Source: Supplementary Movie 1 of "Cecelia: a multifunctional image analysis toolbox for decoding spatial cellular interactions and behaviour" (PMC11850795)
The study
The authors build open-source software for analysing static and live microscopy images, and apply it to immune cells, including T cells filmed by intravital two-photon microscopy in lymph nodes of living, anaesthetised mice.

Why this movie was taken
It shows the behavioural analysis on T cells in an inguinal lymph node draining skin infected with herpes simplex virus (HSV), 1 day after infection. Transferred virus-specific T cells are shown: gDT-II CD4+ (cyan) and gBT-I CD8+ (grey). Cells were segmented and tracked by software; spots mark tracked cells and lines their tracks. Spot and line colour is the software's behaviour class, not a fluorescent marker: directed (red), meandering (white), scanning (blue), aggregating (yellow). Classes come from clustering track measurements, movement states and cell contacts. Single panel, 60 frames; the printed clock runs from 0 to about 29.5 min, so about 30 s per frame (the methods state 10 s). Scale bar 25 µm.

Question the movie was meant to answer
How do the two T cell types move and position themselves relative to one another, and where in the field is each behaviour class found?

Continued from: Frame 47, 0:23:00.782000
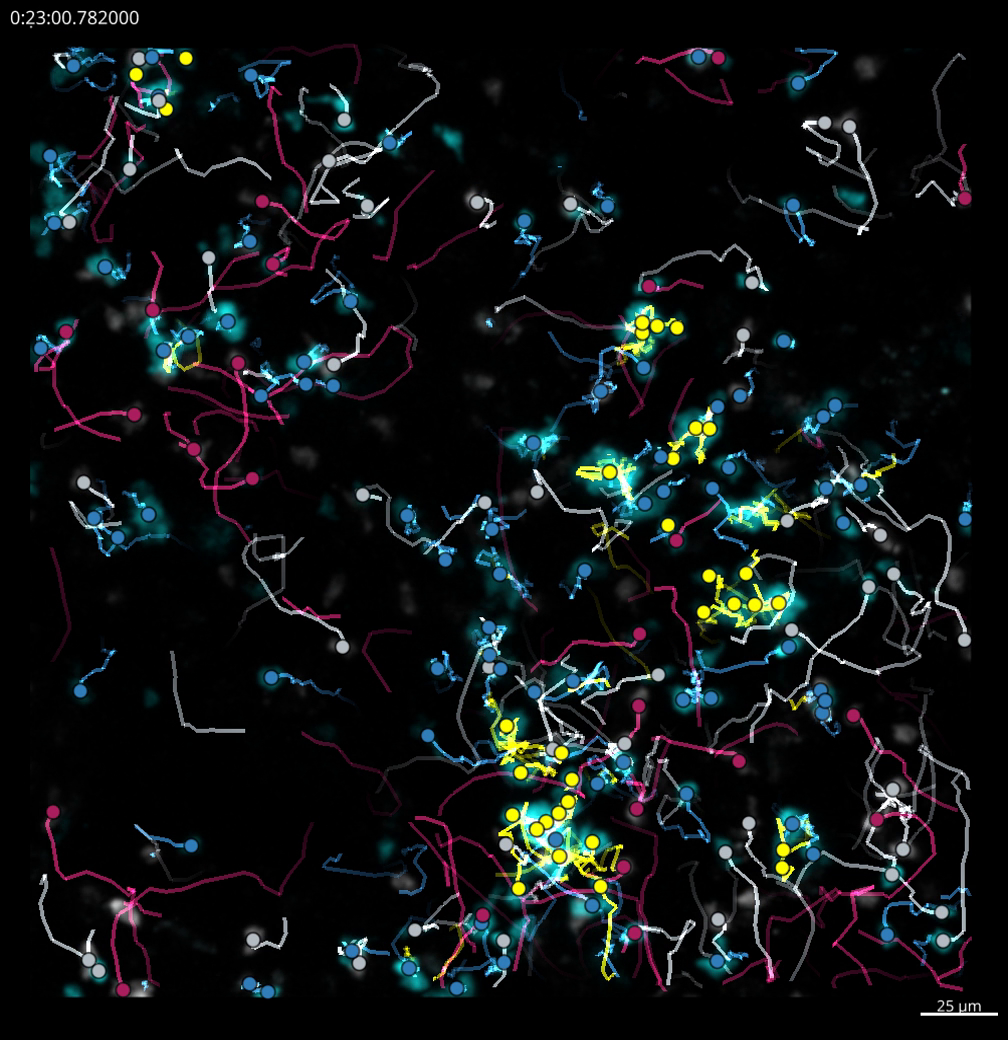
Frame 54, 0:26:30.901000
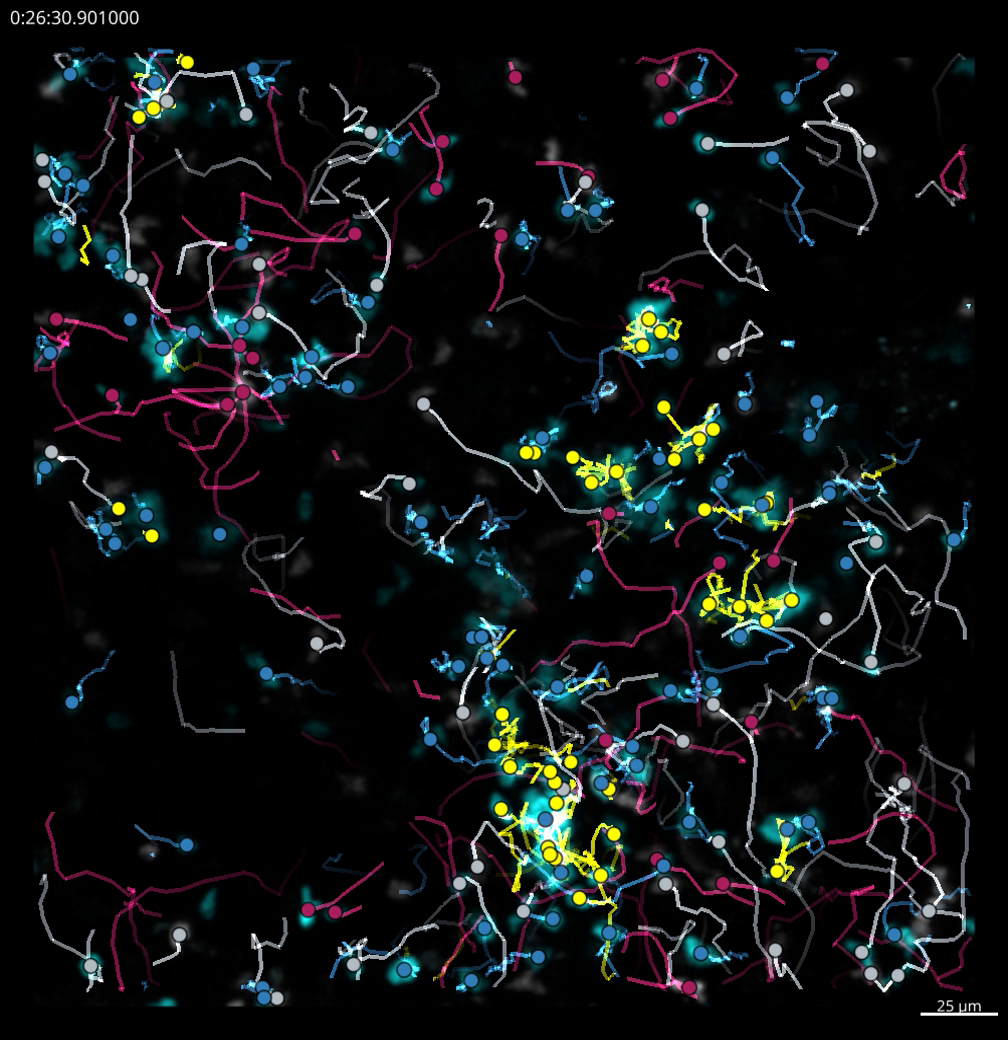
The CD4+ clusters now reshape more than at any earlier time. The large central mass that first carried only scanning labels loosens: from about 24 min its dense gDT-II core fades while neighbouring masses keep theirs, and aggregating cells fan out along one side. T cells may be leaving a shared dendritic cell, though sinking out of the imaged depth would look similar. At the same time gDT-II signal spreads again into the gap between the two large lower masses, so that bridge recurs.

Aggregating cells still occupy the largest mass's lower border, probably including the recent arrival, which fits retention although spot identity is uncertain there.

Two directed cells, one gBT-I and one probably a dim gDT-II, approach the upper border of the mass to its upper right from different sides. The dim one travels about 35 µm, then slows to roughly 3 µm in the last 30 s. Conversely, a gBT-I meandering cell beside a central gDT-II mass runs about 45 µm into sparse tissue.

Four directed cells, three gBT-I and one gDT-II, gather within about 20 µm between small, mostly scanning gDT-II groups, far from the main aggregates. More directed tracks have crossed this spot than almost any other place in the field, so a stromal junction or an unlabelled dendritic cell may draw or channel both cell types.

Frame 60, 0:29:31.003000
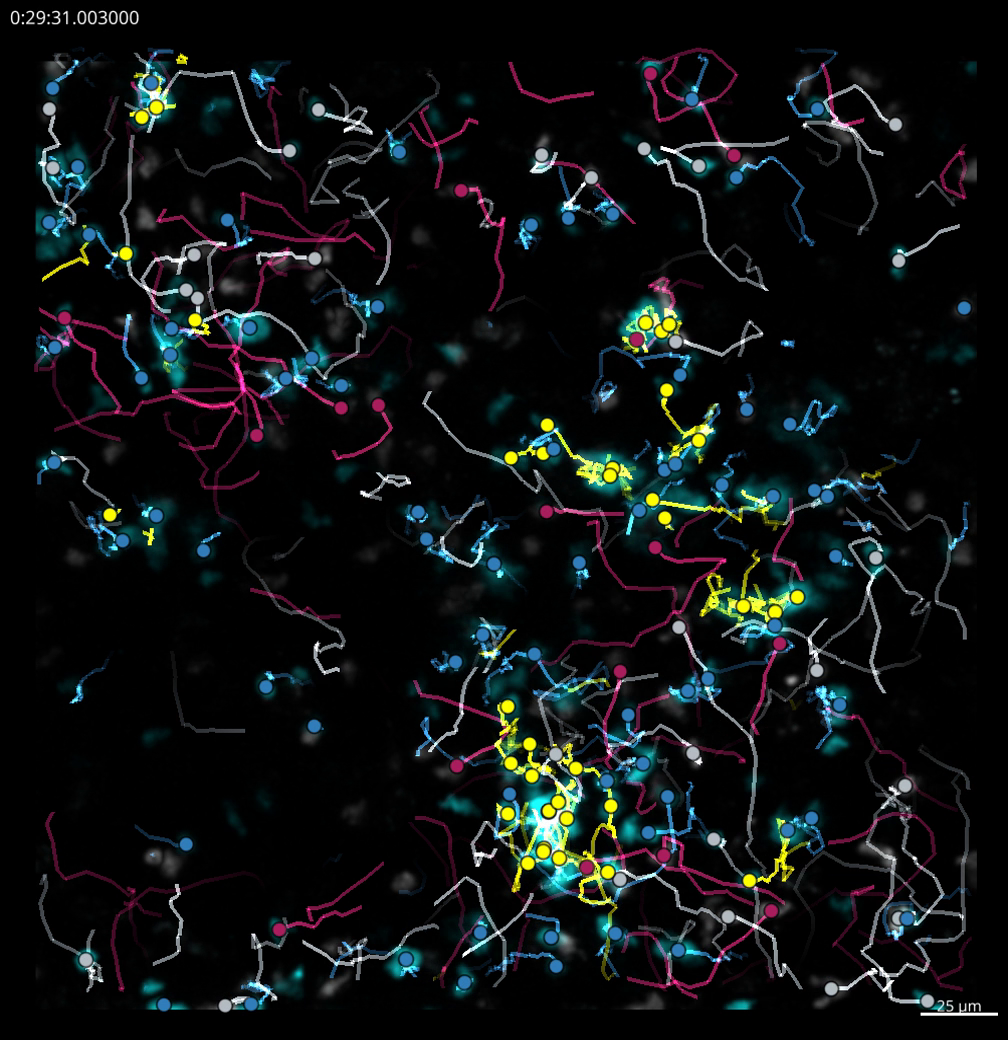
Most CD4+ clusters persist within about 5–15 µm of where they began, still exchanging cells, but not all keep their form. The central mass that carried scanning labels ends as a thinner, spread-out group, while the two large lower masses remain bridged by gDT-II signal. So 30 minutes shows sustained retention at certain sites but little lasting capture of visitors. The gathering of four directed cells disperses within 3 min, so any shared stroma or dendritic cell held them only briefly. Of the two directed cells at the mass above and to the right of the largest, one pauses for about 1.5 min, then departs roughly 20 µm; the other skirts the border until its track ends. That makes probing or crowding likelier than stable engagement.

New arrivals continue. One directed gBT-I cell reaches the largest mass's lower border, slowing from about 15 to 3 µm/min, and another slows beneath the upper-right mass; neither stays long enough to judge. An aggregating-class cell, probably gDT-II, crosses about 17 µm from a neighbouring cluster to the edge of the loosened mass, suggesting that CD4+ cells pass between antigen sites.

Overall, aggregating and scanning behaviours belong mainly to gDT-II cells, while directed and meandering tracks are mostly gBT-I with a gDT-II minority; gBT-I capture remains unproven.

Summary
In a draining lymph node, T cells crawl until antigen on a dendritic cell holds them. Here, one day after HSV infection, the gDT-II CD4+ population already looked divided. Much of it sat in dense masses from 0:00, and most masses were still within about 5–15 µm of their starting places at 29:31, consistent with retention at unlabelled antigen-bearing dendritic cells. Retention was loose: the largest mass spread toward its neighbour from about 15 min, the bridge thinned by 19:30 and formed again from about 25:30, and one large central mass lost its dense core between about 24:00 and 27:30. Some gDT-II cells joined masses (2:00), one slowed as it approached the largest mass (23:00), and others moved between them.

Around these sites, dispersed cells, mostly gBT-I with some gDT-II, ran at roughly 9–18 µm/min. Several slowed beside masses, but those followed long enough mostly left within minutes (10:30, 16:30, 29:31), including a gDT-II cell. Four directed cells gathered away from the main masses at 26:30 and dispersed by 29:31. The movie therefore shows lasting CD4+ clustering with continuing traffic, without demonstrated CD8+ capture.

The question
The movie answers much of this. gDT-II cells mostly form masses and small groups, with some migrating between them; gBT-I cells are mostly single and lie between and beside those masses. Behaviour follows cell type without defining it. Judged by the signal around each spot, 295 of 389 gDT-II tracks are scanning or aggregating and 94 meandering or directed, whereas 179 of 201 gBT-I tracks are meandering or directed. Typical speeds are about 3 and 7 µm/min. Aggregating tracks concentrate on the masses, nearly nine in ten of their spots in the half of the field that holds the main ones; scanning cells are spread throughout. Meandering cells make long curving runs, many through sparse tissue. Directed cells travel around the large masses and also cross among smaller groups elsewhere. These are track fragments, not cells: spots split or merge in clusters, many gBT-I cells carry no spot, mass signal can spill onto neighbours, and contact measurements feed the classes, so part of the match is built in.

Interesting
First, one large gDT-II mass carried only scanning labels (0:00, 7:00), gained aggregating labels (13:30 onward), then loosened from about 24:00. Its cells may have changed engagement and begun to disperse, but re-segmentation could explain the labels and depth drift the fading. I am confident of the order of events, not the cause. Manual 3D tracking with a calcium reporter would test it.

Second, directed tracks crossed repeatedly at one site among small gDT-II groups, where three gBT-I cells and one gDT-II cell briefly gathered at 26:30. It is among the most crossed places in the field. This could be a stromal junction or a shared dendritic cell. Confidence is good for the convergence, low for its cause. Labelling stroma and dendritic cells, and comparing with randomised tracks, would help.

Third, gDT-II cells crossed between neighbouring clusters (12:30, 29:31), suggesting serial engagement with several dendritic cells. Confidence is moderate for movement, low for engagement. Photoconverting one mass and following its cells for hours, with and without MHC class II blockade, would test this.

